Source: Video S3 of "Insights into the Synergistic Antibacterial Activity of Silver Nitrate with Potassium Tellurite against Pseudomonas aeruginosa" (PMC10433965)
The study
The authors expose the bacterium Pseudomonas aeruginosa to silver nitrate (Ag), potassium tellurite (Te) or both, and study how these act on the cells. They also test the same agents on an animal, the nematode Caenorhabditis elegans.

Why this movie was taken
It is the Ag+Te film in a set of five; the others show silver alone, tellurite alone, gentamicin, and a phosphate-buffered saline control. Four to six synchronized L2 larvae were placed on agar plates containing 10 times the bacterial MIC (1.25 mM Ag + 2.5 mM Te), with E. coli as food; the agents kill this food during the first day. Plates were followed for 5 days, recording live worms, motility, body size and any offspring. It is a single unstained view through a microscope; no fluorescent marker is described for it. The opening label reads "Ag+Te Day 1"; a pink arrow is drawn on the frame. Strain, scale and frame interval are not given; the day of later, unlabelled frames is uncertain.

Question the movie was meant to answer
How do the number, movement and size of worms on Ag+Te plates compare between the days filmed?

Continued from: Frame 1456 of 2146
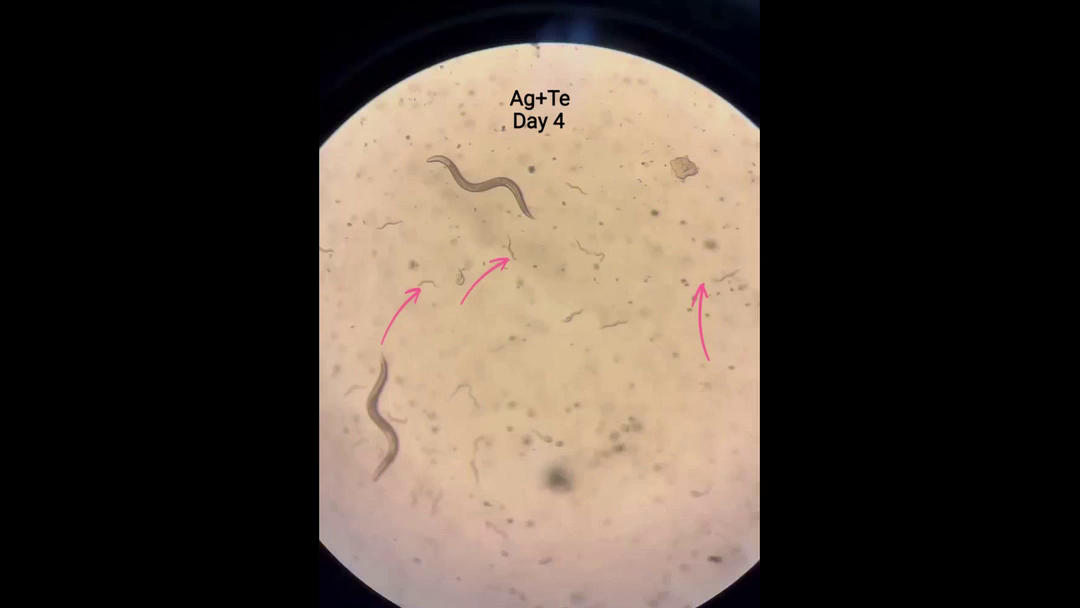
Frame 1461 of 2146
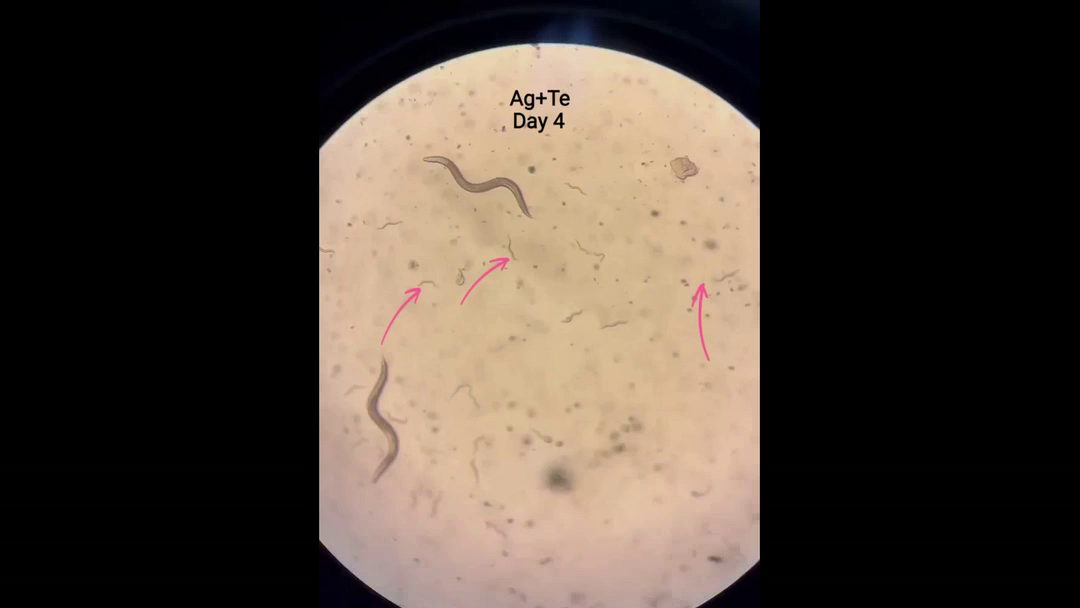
Both large Day 4 worms are alive and crawling, so four days on silver and tellurite have not paralysed the animals that survived to this age. The worm nearer the label slides by a few hundredths of its length: its blunter end reaches forward, its finely tapered end follows, and its curves stay almost in place while the nearby specks hold still. It is therefore probably moving head first, with body-wall muscles passing bends backward against the grip of the agar. The other large worm slips slightly less, also along its own curves, with its finer end trailing.

The slender young larvae show no clear movement. One near the first worm may shift slightly, but too little to count. Newly hatched larvae often pause, and five frames are too few to separate resting from weakness or death. Their presence still shows that embryos hatched, but not yet that the offspring are healthy.

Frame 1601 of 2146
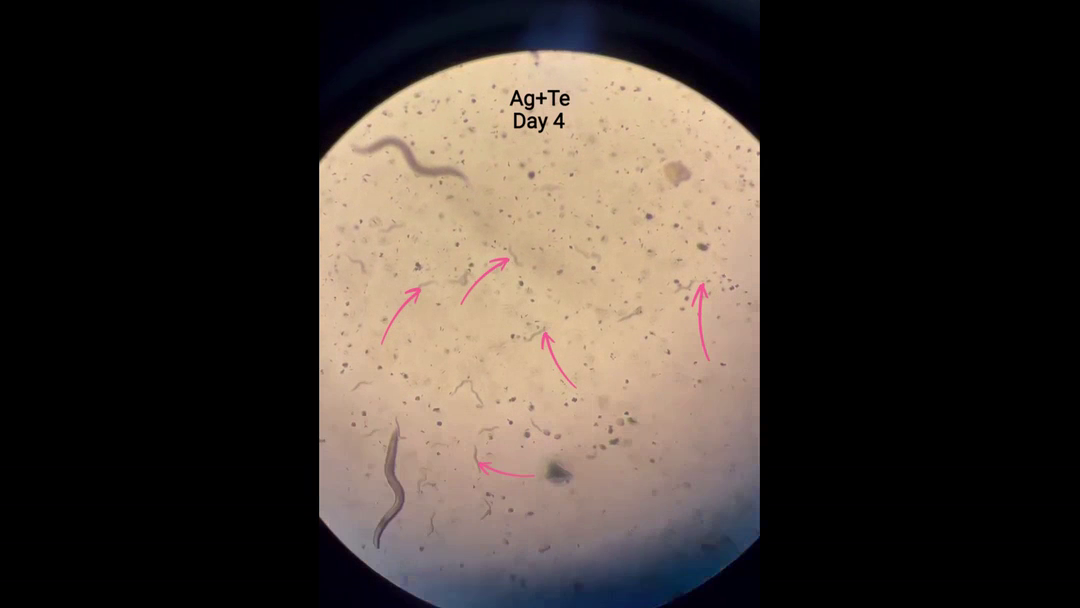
The offspring can crawl, which settles the doubt in the last note: at least some larvae hatched on silver and tellurite have working nerves and muscles. Two slender larvae that lay close together near mid-view travel apart, the newly arrowed one by more than its own length. Another crawls in from the edge of view, and one beyond the large dark clump changes from a hook through a loop to a shallow wave. Others, including an arched one, hold their posture; rest, weakness and death remain possible for these.

Both large worms advance steadily by about half a body length, fine tail trailing, so their forward wave-generating circuits sustain crawling without the reversals seen on Day 2 and Day 3. This could be dispersal from poor food, though well-fed worms also roam.

Several smooth-rimmed ovals near the clump, about a quarter of a larva's length and like those on the Day 3 agar, are very probably unhatched eggs. One larva rests with its tip against an egg, but it does not emerge from it here. More specks appear because the focus shifts, so they do not show new precipitate or more hatching.

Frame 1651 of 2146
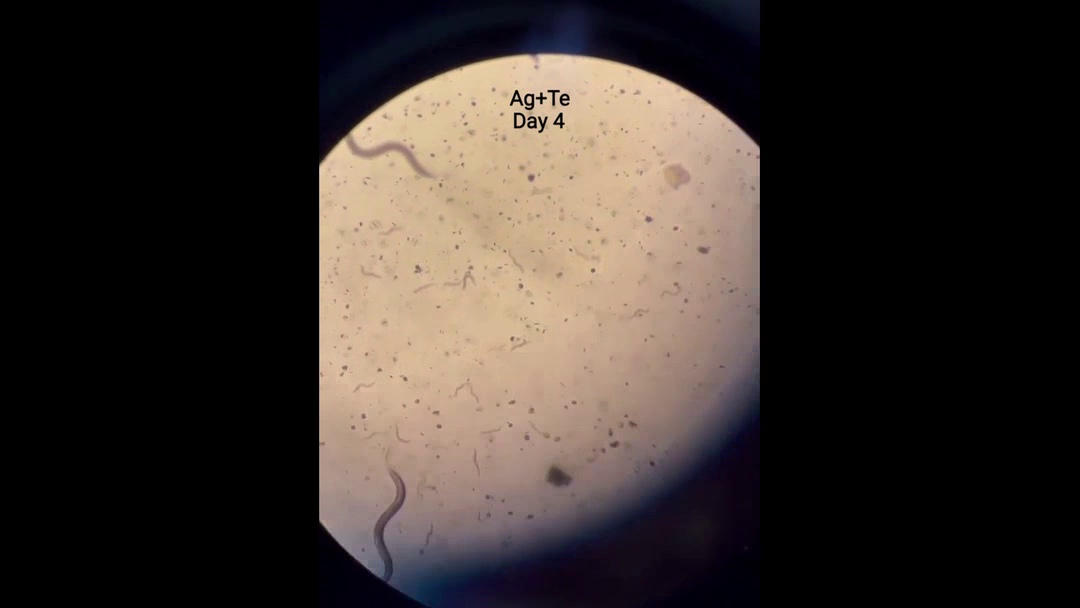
Both large Day 4 worms sustain forward crawling: each advances roughly a quarter of its body length with the fine tail trailing, and neither reverses. Their bends stay nearly in place as the bodies slide through them, so body-wall muscles are still passing waves backward against the grip of the agar. The worm nearer the label starts to leave the view, again travelling rather than dying.

Several offspring move too. The arrowed larva farthest from the large worms slides by a third to a half of its own length and passes a bend along its body into an S, while a nearby larva goes from nearly straight to strongly bent. This strengthens the evidence that nerves and muscles work in larvae hatched on silver and tellurite. The arched larva nearer mid-view barely changes; resting, weakness and death remain possible for it.

A young larva now lies clear of the departing large worm's tail, probably uncovered rather than newly hatched. The eggs near the clump show no hatching, and encroaching shadow hides others.

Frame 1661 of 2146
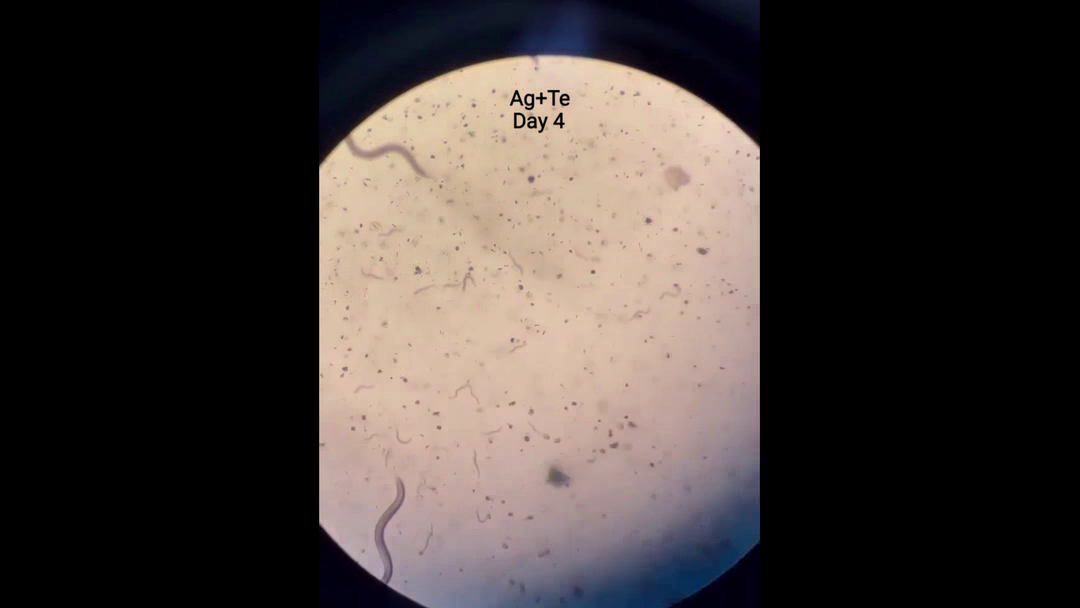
The two large Day 4 worms keep crawling forward, so their motor circuits are still passing bends without reversing. The worm nearer the edge opposite the label draws its tapered tail forward by less than a tenth of its length while the neighbouring specks and dark clump hold still, and more of its front probably passes out of view. The worm nearer the label advances less, its tail following the same curves.

A slender body stays behind where the first worm's tail tip seemed to reach. It is probably a young larva that had lined up with the tail, not one that has just hatched, though a faint crawling track is possible.

The other offspring mostly hold their bends, including the arched larva. Since several crawled earlier, this brief stillness fits resting, but cannot exclude weakness or death in those never seen moving. The retreating shadow makes hidden objects visible again, so it gives no evidence of more hatching or new precipitate.

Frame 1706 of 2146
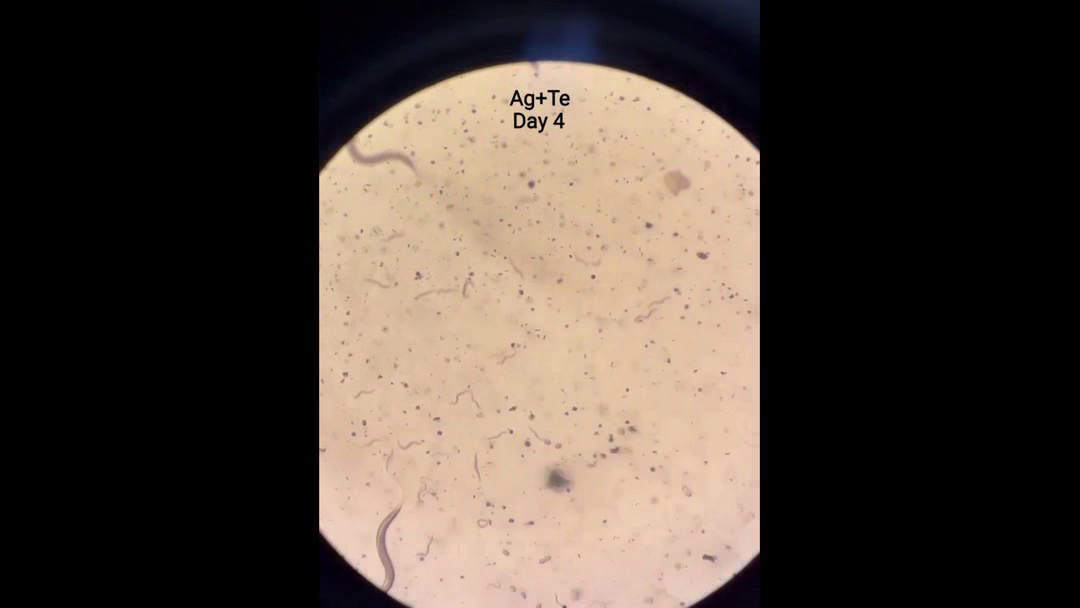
The offspring show the most telling activity here: several young larvae are actively rebending, so coordinated dorsal and ventral contraction is not limited to one or two of them. One larva near the departing worm's tail opens from a hook into a shallow wave, another closes a hook into a small loop, and two on the far side of the field come together until they nearly overlap. A meeting could be chance or a shared patch of food. The arched larva still keeps its shape, so rest, weakness and death all remain possible for it.

Both large worms crawl on without reversing, their tails advancing by at least a tenth of body length beyond the slight shift of the view. A faint curved line now seems to run from the larva left behind to the tail of the worm opposite the label, probably a groove pressed into the agar, so both of my earlier explanations may hold.

The pale ovals exposed as the shadow moves, one pair of them touching, do not change. Their smooth rims and size make them very probably eggs, and no hatching is visible.

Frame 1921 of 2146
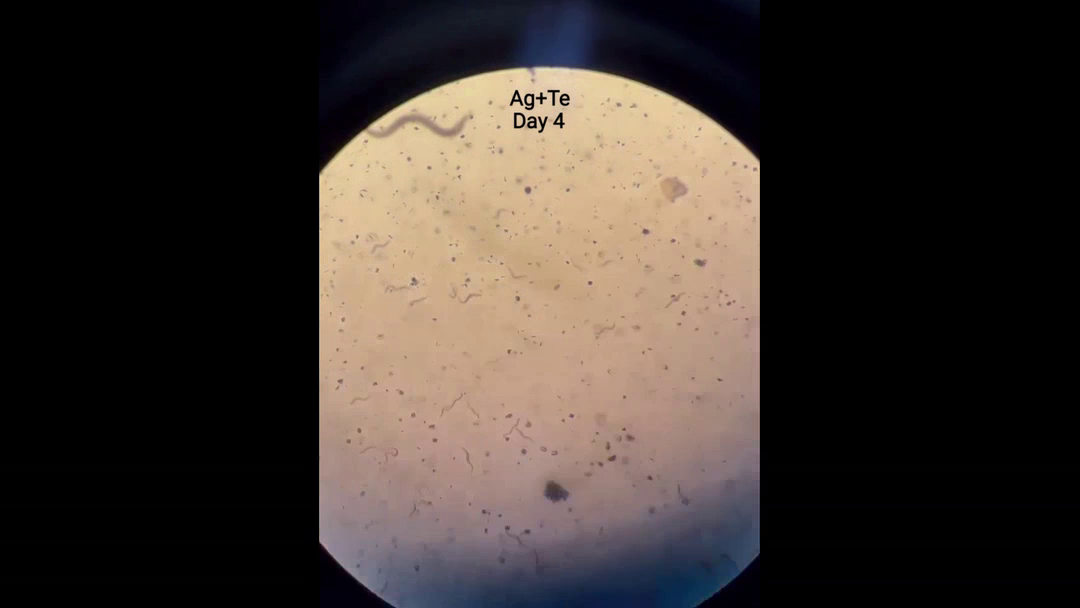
The large Day 4 worm nearest the label turns back after four days on silver and tellurite, so its nervous system can still reorient it and not just drive it straight ahead. Its front end probably doubles back beside its tail at the edge of view. The tail then slips out as the front crawls in with broad S-shaped bends, although part of the turn is hidden and a second worm entering is possible. Local searching fits this as well as dispersal. The other large worm keeps crawling out until it is gone.

Offspring remain active. The pair that had nearly overlapped draws apart, and the hooked larva opens into a wave. Another crawls to the arched larva and overlaps it, so the arch's apparent change could be either body's movement. Two larvae near the dark clump also converge and cross. The larva whose tip had rested on an egg crawls off, and another slides across a touching pair of eggs. These look like hatching for a moment, but the eggs stay whole behind them, so both are chance contacts or foraging. The advancing shadow hides some larvae.

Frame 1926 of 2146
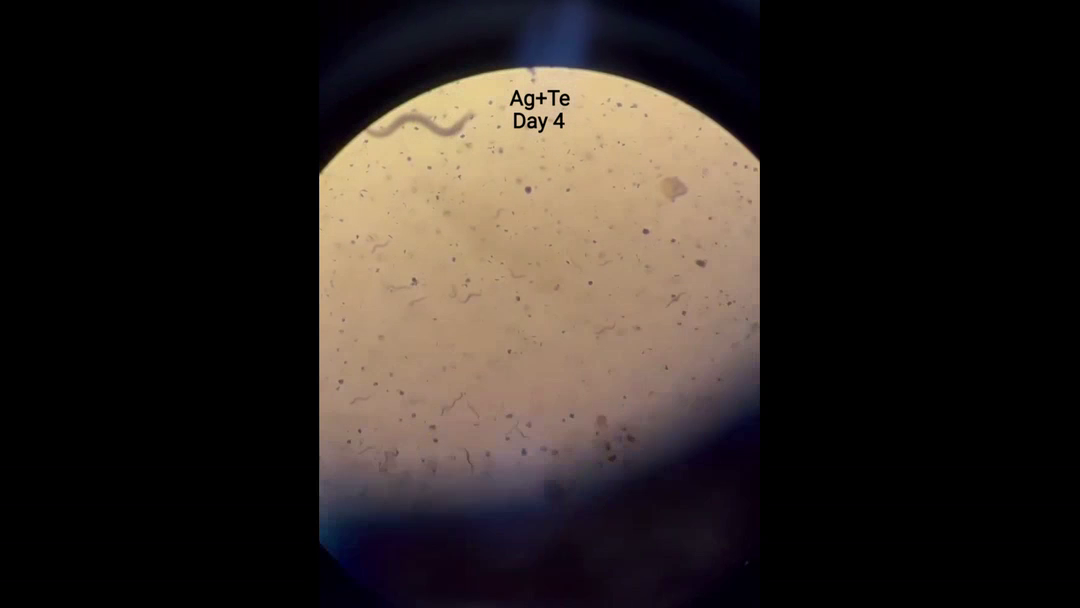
The returning large Day 4 worm probably continues its slow crawl into view. Its front tip reaches forward by only a few hundredths of the visible body length while the neighbouring specks stay put, and its broad bends keep their places. That fits a body sliding through its own curves, but the step is too small to count as firm evidence of a travelling wave.

The offspring still in the light, including the converging pair and the larvae overlapping near the arch, hold their postures. Since several of them rebent and crawled earlier, such a brief stillness fits resting or a slow part of the bending cycle and says nothing new about toxicity.

The spreading shadow hides the larvae beyond the dark clump, so their disappearance is not death or dispersal. Just before it reached them, two small ovals near the clump, with pale centres and roughly a quarter of a young larva's length, were still whole, so these eggs had not hatched.

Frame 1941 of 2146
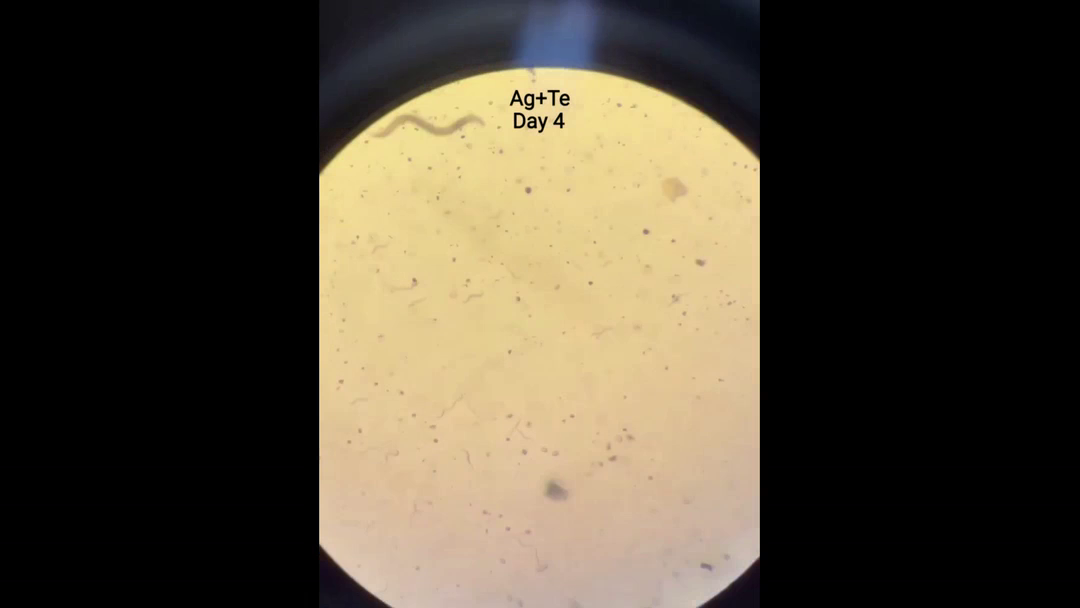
The large Day 4 worm is clearly crawling head first into view, which confirms the slow advance I could only suspect in the last note. Its front tip moves forward by roughly a tenth of the visible body length and swings to the opposite side, starting a new bend, while the nearby specks stay put. The older bends keep roughly their places or slip slightly tailward as the body slides through them. Motor neurons are therefore still alternating dorsal and ventral contraction after four days on silver and tellurite. Its rear now seems to taper to an end just inside the view, so most or all of the animal is probably visible.

The offspring that stayed visible, including the crossing pair, show no clear rebending, which fits a short rest. Larvae beyond the dark clump reappear as the shadow lifts, so they had been hidden, not lost. The small ovals remain unchanged, and no hatching is evident.

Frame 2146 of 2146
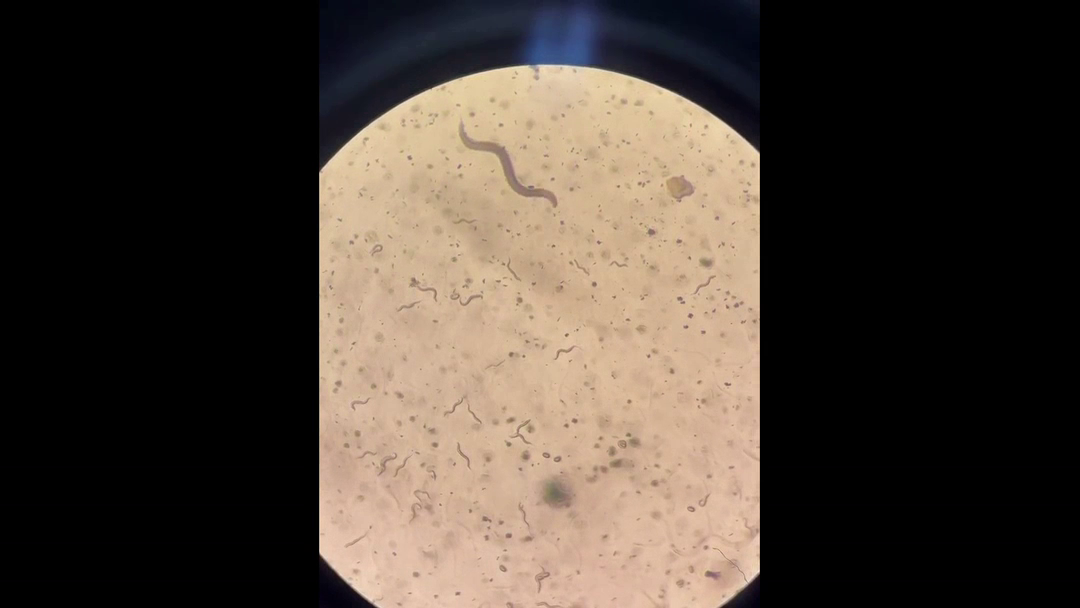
The large worm sustains coordinated head-first crawling after four days on silver and tellurite, advancing roughly three quarters of its length. Its head swings alternately to each side, starting new bends that stay nearly in place on the agar as the body and tapered tail follow, so motor neurons still send waves head to tail. It never reverses, brushing past a dark speck as it goes.

Sharper focus now resolves at least twenty young larvae and several eggs, about a quarter of a larva's length, none of which visibly hatches. A larva again slides across the touching pair of eggs and leaves them whole. Several larvae rebend: one closes from a wave into a loop, and another near two eggs opens from a hook and crawls.

Across the days, the worms grew, kept moving and reproduced, so this dose did not block development or fertility. Without the control film or a frame interval, slower growth, slower crawling or a smaller brood cannot be excluded.

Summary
Each worm crawls when motor neurons contract dorsal and ventral body-wall muscles alternately. The bends travel along a pressurised body and push against the agar surface, while food taken in supports growth and reproduction. Both functions persisted on silver and tellurite. On Day 1 (frames 1 to about 470), one larva crawled steadily while another mainly rebent in place. By Day 2 (labelled at 531), worms were about twice as long and crawled, reversed and turned. On Day 3 (981 to before 1456), they were of young adult size, with egg-like ovals already on the agar; one backed up, folded through an omega turn and crawled off head first, while others left the view. On Day 4 (from about 1456), large worms, probably egg-laying adults, crawled among young larvae and eggs. At least twenty larvae were resolved by frame 2146. Many moved, so hatching yielded animals with working muscles and nerves, although no egg was seen to hatch. Dead E. coli probably supplied nutrients, although feeding was never visible.

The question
The movie answers partly. Worms stayed motile on all four filmed days (frames 191, 531, 1251 and 2146). Apparent length rose each day, to about 2, 2.8 and 3.3 times the Day 1 length on Days 2, 3 and 4. This assumes constant magnification, which the equal egg size on Days 3 and 4 supports for those two days. Visible original worms numbered two, three or more (one uncertain thin body never moved), four, then two. Animals left and entered the fields, so these counts do not measure survival; the later jump in total number is offspring (from 1456). Speeds cannot be compared without a frame interval, and Day 5 is not evident. The phosphate-buffered saline control film looks similar: worms lengthen and young larvae are present on Day 4, though its Day 4 scale appears different. The two films exclude complete paralysis or sterility on Ag+Te, but not partial toxicity, which needs calibrated lengths and whole-plate counts.

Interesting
First, development seems close to normal speed: L2 larvae gave probable eggs by Day 3 and hatched offspring by Day 4. The eggs offer an internal ruler. If they are the usual 50 micrometres long, worms were nearly 0.9 millimetres on Day 3 and about 1 millimetre on Day 4, both adult sizes. I am moderately confident. Bacteria killed by some methods can slow C. elegans growth (PMC10514698), so timed moults, calibrated lengths and brood counts, with live or killed food and with or without the agents, would separate toxicity from diet.

Second, reversals and sharp turns stood out on Days 2 and 3, while Day 4 adults mostly made long forward runs, apart from one probable turn at the edge of view. This could reflect a shift from local search to roaming, or avoidance. Confidence is low, with few worms and short clips. Tracking on half-treated plates with equal food would test it.

Third, the offspring are similar in size and share one patch with unhatched eggs. They may come from one recent laying bout, or be L1s arrested by poor food. Confidence is low. Following them for two days, then adding live E. coli on clean agar, would distinguish these from lasting damage.

